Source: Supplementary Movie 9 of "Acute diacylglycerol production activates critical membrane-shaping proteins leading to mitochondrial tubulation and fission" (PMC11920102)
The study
The authors change the lipid composition of the outer mitochondrial membrane in living cells and, separately, add purified proteins to artificial membranes on glass, to test how the lipid diacylglycerol (DAG) affects membrane-shaping proteins such as Drp1 and endophilin B.

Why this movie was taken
It follows, at high frame rate, a cell-free supported planar lipid bilayer while the purified N-BAR domain of human endophilin B1 (residues 1-270, mEGFP-tagged, 1 µM) is flowed in. The printed lipid mix is 80% DOPC, 15% cardiolipin and 5% DAG, plus 1% of the fluorescent lipid TR-DHPE. There is one panel, showing only the membrane (TR-DHPE) fluorescence by widefield microscopy; the protein's mEGFP signal is not shown. Contrast is inverted, so darker means more membrane fluorescence and white means little or none. The field is 23.8 µm wide. Frames are 0.08 s apart, 201 frames covering 0-16 s, played at 10 frames/s (slower than real time). Experiments were at 25 °C.

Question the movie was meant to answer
Does the membrane change when the protein is added, and if so how, where and how quickly?

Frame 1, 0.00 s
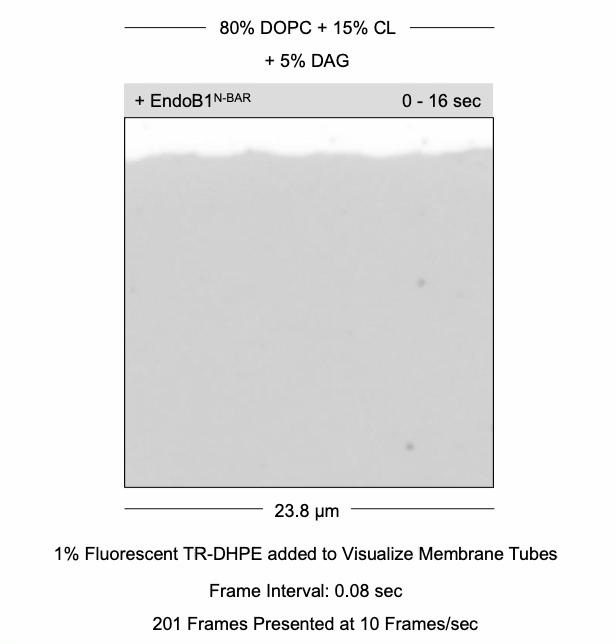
The system is a single flat lipid bilayer resting on glass, a stripped-down stand-in for the outer mitochondrial membrane. DOPC forms the fluid bulk, cardiolipin supplies negative charge, and DAG, with its tiny headgroup, is a cone-shaped lipid known to loosen headgroup packing and expose hydrophobic defects. Endophilin B1's N-BAR domain is a crescent-shaped dimer. In other work, N-BAR domains bind anionic membranes through their positively charged concave face, wedge amphipathic helices into the outer leaflet, and, when crowded, bend the membrane into tubes. The experiment asks whether 1 µM of this domain can do so here, pulling membrane off a support whose adhesion favours flatness, and how fast. Without a DAG-free comparison, this movie alone cannot assign any effect to DAG.

At this moment the bilayer is still at rest. TR-DHPE is spread evenly across the sheet, with no tubes or holes, as expected of a continuous flat membrane. The sheet ends at a gently wavy free edge, beyond which the glass is almost bare; that edge could be where lipid is most easily mobilised. The few small bright-lipid spots are probably adhering vesicles or small membrane buds. Because the mEGFP channel is not shown, I can't tell whether any protein has already bound.

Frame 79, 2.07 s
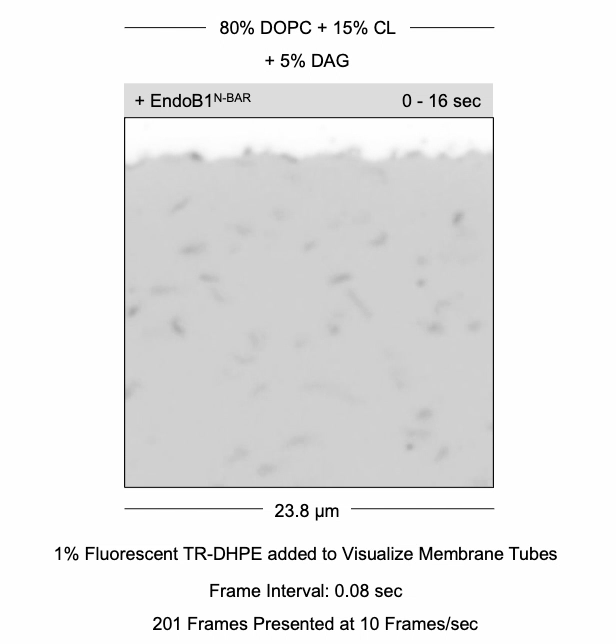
The bilayer is now buckling into tubes, after a lag of about a second in which the sheet stays essentially flat. Faint lipid-rich spots then arise across the interior, and by 2 s many have given way to short rods, mostly 1-2 µm long. Their wide scatter suggests many independent nucleation sites, so the free edge is not the main source, as I had suggested it might be. The edge does respond, becoming jagged around 1 s and then gathering bright-lipid clumps. The two prominent original spots stay put and do not visibly seed tubes.

The lag probably reflects protein arriving and accumulating until N-BAR density is enough to overcome adhesion and bending cost; helix insertion would also expand the upper leaflet and favour buckling. Growth from spots into rods argues against vesicles simply landing from the flow. No holes have opened, so the fluid sheet probably supplies lipid laterally. Blurred, faint rods may be moving or rising out of focus.

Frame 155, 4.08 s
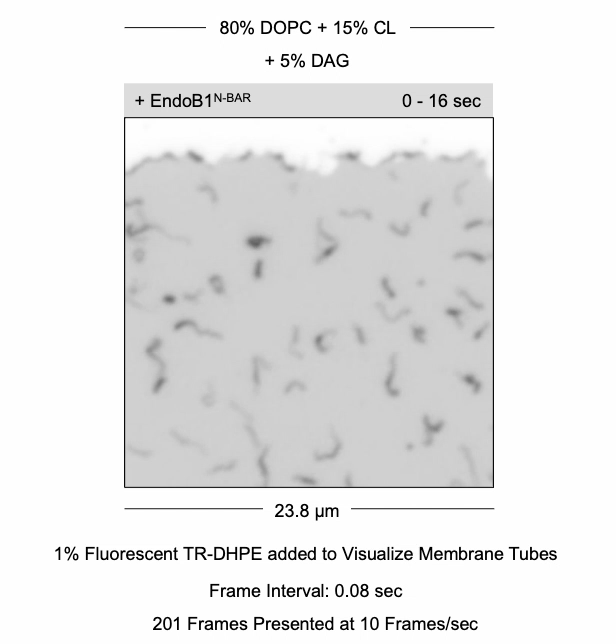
The N-BAR-coated membrane is now thickening and folding its tubes after a burst of elongation. New rods keep appearing until about 3 s, and total tube length roughly triples by 3.5 s before levelling off. TR-DHPE signal keeps climbing after that, as faint rods become stronger and curve into worms, hooks and kinked forms, several about 3 µm long. Many change shape while staying near the same place, as expected of flexible tubes tethered to the sheet at one point. The extra signal means more membrane per spot, probably from tubes thickening, folding or overlapping, though tubes settling into focus would look similar. The strongest clump, in the upper interior, builds from a small spot over roughly 1.5 s and may be a tangle.

The free edge gathers a nearly continuous lipid-rich rim and begins to recede, first at the far flank, by about 1.5 µm between 2.5 and 3.7 s, then by about 1 µm in a central notch after 3.5 s. If brightness tracks lipid, the tubes already hold the equivalent of about 30 µm² of flat bilayer, yet only about 4 µm² of glass has been bared. The evenly labelled sheet therefore probably carries in lipid from beyond the field. The retreat could mean the edge is starting to pay for tube area, or that protein destabilises it directly.

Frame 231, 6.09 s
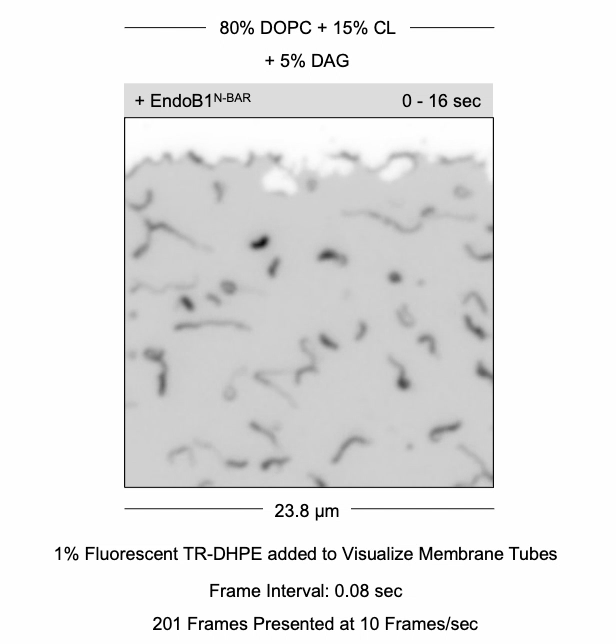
The N-BAR-coated bilayer is still lengthening its tubes, but the sheet is now starting to tear. The first gap opens as a pinhole just beneath the lipid-rich rim at about 4.2 s, stays small for a second, then widens after 5.3 s to about 2 µm. A second hole opens nearby, just behind the free edge, between about 5.4 and 5.75 s and is also roughly 2 µm wide by 6 s, while the older notch spreads sideways. Tube growth has probably drawn enough area from the sheet to raise its tension, so it fails near its boundary; helix insertion weakening the bilayer there could contribute. The pause before widening suggests that a small pore is held in check until tension rises or the bilayer lets go of the glass. The rim partly persists over the gaps, as expected if it is itself tubulated membrane.

Inside the sheet, few new tubes appear. One rod straightens and extends from about 3 to 5 µm, while several neighbouring rods and hooks come to form a thin line of about 8 µm and a zigzag. They may have fused, or merely grown until they overlap. Other tubes fold into loops or dense, rounded spots, so the rising TR-DHPE signal there at least partly reflects compaction.

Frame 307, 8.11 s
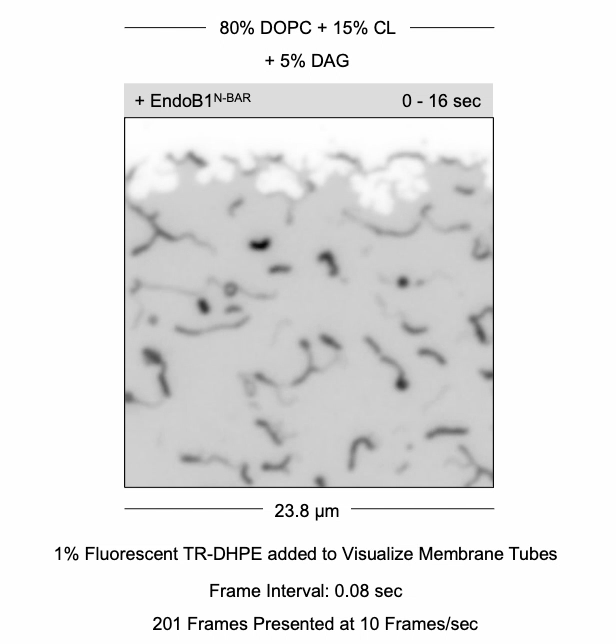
The N-BAR-coated sheet is now losing area along its boundary, where holes multiply and spread, while the interior stays continuous and its tubes keep filling with membrane. The largest hole grows from about 2 to 5 µm wide. One lobe bursts inward by about 1.5 µm between 6.3 and 6.9 s, then slows as others open beside it. A new hole appears behind the rim between about 7.1 and 7.8 s and quickly reaches 3 µm. This jerky, scalloped retreat suggests that the bilayer alternately sticks to the glass and peels away. The hole margins gather no obvious lipid-rich rim, so their lipid probably flows back into the sheet, relieving tension and feeding tubes. The original rim stays behind over bare glass, strengthening the case that it is separate, tubulated membrane.

TR-DHPE signal in the interior tubes rises by roughly 45%, so tubulation is still drawing in lipid even though few new tubes appear. Their outlines change too: a short rod pivots in place, a rounded spot resolves into a loop, and one thin tube is now traceable for about 9 µm.

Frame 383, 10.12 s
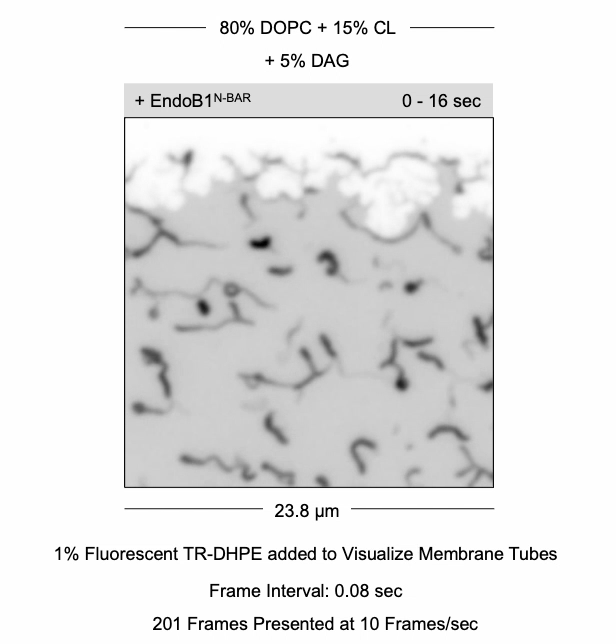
The N-BAR-coated sheet keeps tearing back from its boundary, and one front has now run into a tube. The largest hole's leading lobe advances about 0.9 µm by 9 s, then slows on reaching the long curved tube ahead of it, creeping another half micron as the tube bows inward by about the same amount, and stops at about 9.8 s while the hole widens. The tube was there before the hole arrived, so it isn't a rim gathered by the tear. It probably pins the front where it is joined to the sheet, or supplies lipid that relieves local tension, though sticky glass could also slow the tear. Another hole spreads at the sheet's boundary after about 9 s, and faint threads left between lobes suggest incomplete peeling.

In the intact interior, tubes increasingly make contact. A short rod swings onto a longer one to form a T, while a bent tube becomes Y-shaped. From a neighbouring trident-shaped cluster a faint thread grows out toward that Y, lengthening to about 3 µm and reaching it by about 9.7 s, so this link forms by growth of a new thin tube rather than by two tubes drifting together. The contacts could be true junctions formed by fusion or branching, or just crossings.

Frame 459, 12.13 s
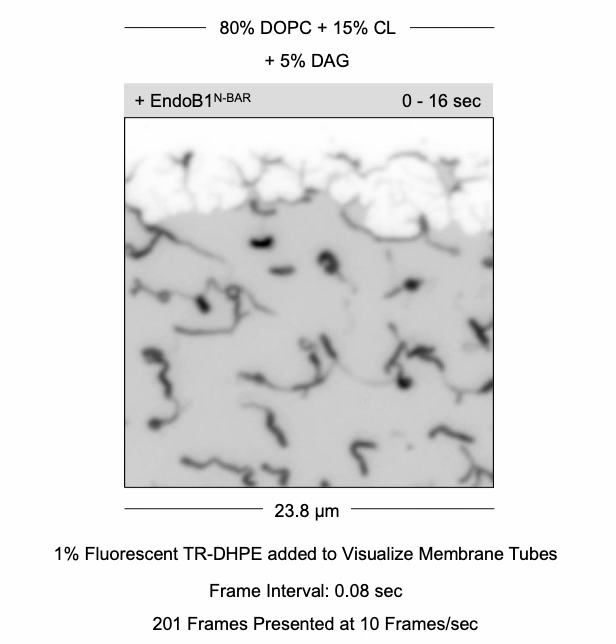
The N-BAR-coated sheet is still losing its boundary, but the tear is changing character: neighbouring holes merge and the scalloped front becomes smoother. Bilayer projecting between lobes retreats by roughly 1-2 µm, and most of the smoothing on one flank comes after about 11 s. Line tension probably drives this, because erasing protrusions shortens the costly open edge while tension keeps drawing lipid inward. The largest hole barely deepens where it meets the curved tube, while the front advances elsewhere, which strengthens the pinning idea. Thin tubes stay on the cleared glass, some where sheet had lain, so not all the lipid flows back.

In the intact interior, the short rod of the T lengthens to reach the ring above, a faint hook curls against the trident, and the thread to its neighbour persists. A rod also extends beside a dense spot. Tubes are therefore still growing and linking, though widefield cannot separate fusion from contact.

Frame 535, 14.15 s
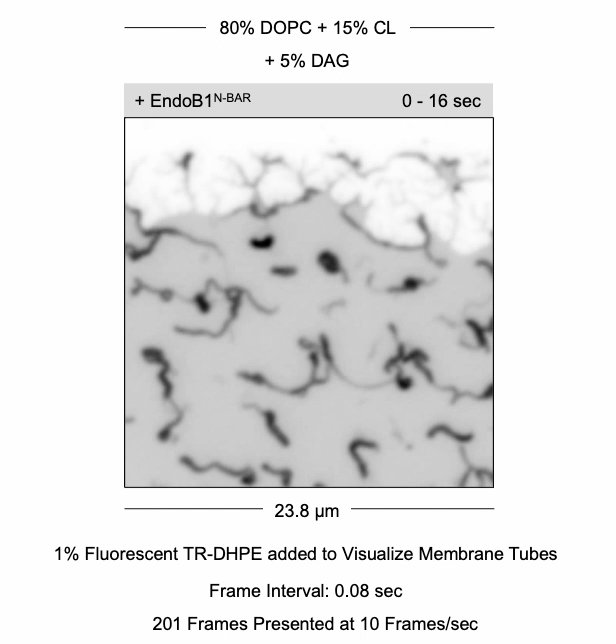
The N-BAR-coated sheet has slowed its retreat along most of its boundary, but its tubes are still taking up membrane. On one flank, a hole deepens by about 1.3 µm, nearly all before 13.3 s, and then stops. The largest hole advances about half a micron between 12.5 and 13 s, but its curved tube shifts and bends with the front. That refines my pinning idea: the tube is probably a yielding, draggable barrier rather than a fixed anchor. The opposite flank barely moves, perhaps because lipid flowing from the tears has relieved tension, or because the glass holds it there.

In the intact interior, tubes rearrange and compact. The open centre of one ring fills in to leave a dense spot, while the trident's arms draw together by 14 s. The thin thread to its neighbour persists for the whole interval, favouring a physical link over a chance crossing, though fusion remains unproven. A faint long thread collapses to a short segment, probably by retracting or leaving focus. Little is added to the outline of the network, yet TR-DHPE signal in the interior tubes rises by about a fifth, while tubes stranded on bare glass stay nearly unchanged. The interior tubes are therefore probably still drawing lipid from the sheet they are joined to, mostly by thickening or folding.

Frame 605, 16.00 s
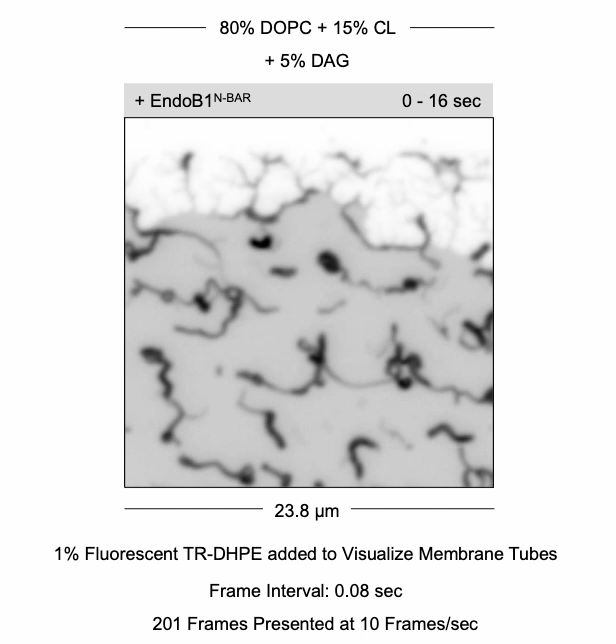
The N-BAR-coated bilayer is settling into a slowly rearranging tube network beside a nearly stalled tear, though its tubes keep gaining membrane. The largest hole doesn't deepen, but the tube along its front is pulled from a smooth curve into a straighter, cornered line, consistent with the yielding barrier I proposed. The main advance is at the central hole, which pushes in by about 0.6 µm until 15 s and fills the hook-shaped tube ahead of it, so that this tube now lines the front as a U. A scrap of sheet stranded on the cleared glass also opens up. The interior sheet remains continuous.

Remodelling continues there on a fine scale. A faint, wavy thread extends between a dense rounded spot and its neighbour, nearly bridging them by 15.7 s, and a faint hook straightens into a rod almost 2 µm long. The trident's arms close onto each other while the Y-shaped cluster tightens into small loops, and their connecting thread survives. At the far flank a thick rod moves in from beyond the field after about 14.7 s, and bare glass appears behind it. TR-DHPE signal in the interior tubes rises by nearly another fifth while almost no further sheet is lost, so the tear is not stalling because tubes have stopped growing; lipid probably still arrives through the continuous sheet beyond the field.

Overall, the membrane tubulates within about 2 s, and tearing follows, probably as the tubes draw down sheet area. Whether DAG accelerates either still needs the DAG-free comparison.

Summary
A fluid DOPC/cardiolipin/DAG bilayer held flat by adhesion to glass meets endophilin B1's N-BAR domain. In other work, such domains bind anionic membrane, insert helices and, when crowded, bend it into tubes. The sheet stayed essentially flat for about 1 s, then spots scattered across it became short rods by 2 s. Total tube length tripled by about 3.5 s; tubes then increasingly curved, touched, folded and compacted, and TR-DHPE signal in them kept rising to the end.

The free edge gathered a lipid-rich rim, receded at the far flank from about 2.5 s and notched after 3.5 s. A first pinhole opened beneath the rim at about 4.2 s and a larger hole behind the edge at about 5.5 s; holes spread jerkily, then merged by 12 s. By 16 s, retreat had nearly stalled, with roughly 3-6 µm of sheet lost along most of the boundary. The interior stayed continuous beneath a slowly rearranging tube network, and thin tubes remained on the cleared glass. Probably tubes drew lipid from the sheet, raising tension until its weak boundary tore, though direct destabilisation by protein remains possible. Total membrane signal in the field rose by about a third despite the lost sheet, so lipid probably also flowed in from outside the field, if brightness tracks lipid.

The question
Yes, the membrane changes, and this movie shows clearly how, where and how quickly. The flat sheet at 0 s carries scattered rods by 2.07 s and many curved tubes by 4.08 s, arising across the interior rather than mainly from the edge. Tearing follows near the boundary, evident at 6.09 and 8.11 s, broad at 12.13 s and nearly stalled by 16.00 s, although tubes are still gaining membrane then.

The cause is answered only partly. The timing fits N-BAR action, but protein binding isn't shown here, protein arrival isn't marked, and there is no buffer-only flow control. In the paper's Supplementary Movie 11, with the same lipids but Drp1 and GTP added too, mEGFP-tagged N-BAR appears alongside the membrane spots and marks the tubes, which supports that reading. DAG's contribution cannot be judged without a DAG-free bilayer.

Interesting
1. Thin tubes persist on bare glass after the sheet retreats, some where sheet had lain. A protein coat may stabilise them against draining back; in Supplementary Movie 11, N-BAR does label strands left over cleared glass. Persistence is clear; that the coat is what stabilises them is a guess. Image mEGFP alongside TR-DHPE without Drp1, and wash out protein after tearing.

2. The largest tear slows at a curved tube, which then bends and straightens with the front. The tube may be a draggable barrier or a local lipid source; sticky glass could also slow the tear. I'm moderately confident they interact. Track many fronts meeting or missing tubes, vary glass adhesion, and photobleach the tube to follow lipid exchange.

3. A thin thread grows out of one tube cluster, reaches another by about 9.7 s, and links them to the end while both rearrange. This favours a physical connection, perhaps by fusion or tethering, and DAG's cone shape might assist fusion. Connection is likely, fusion unproven. Mix differently labelled tubes, bleach one side of a link, use electron microscopy, and compare DAG levels.

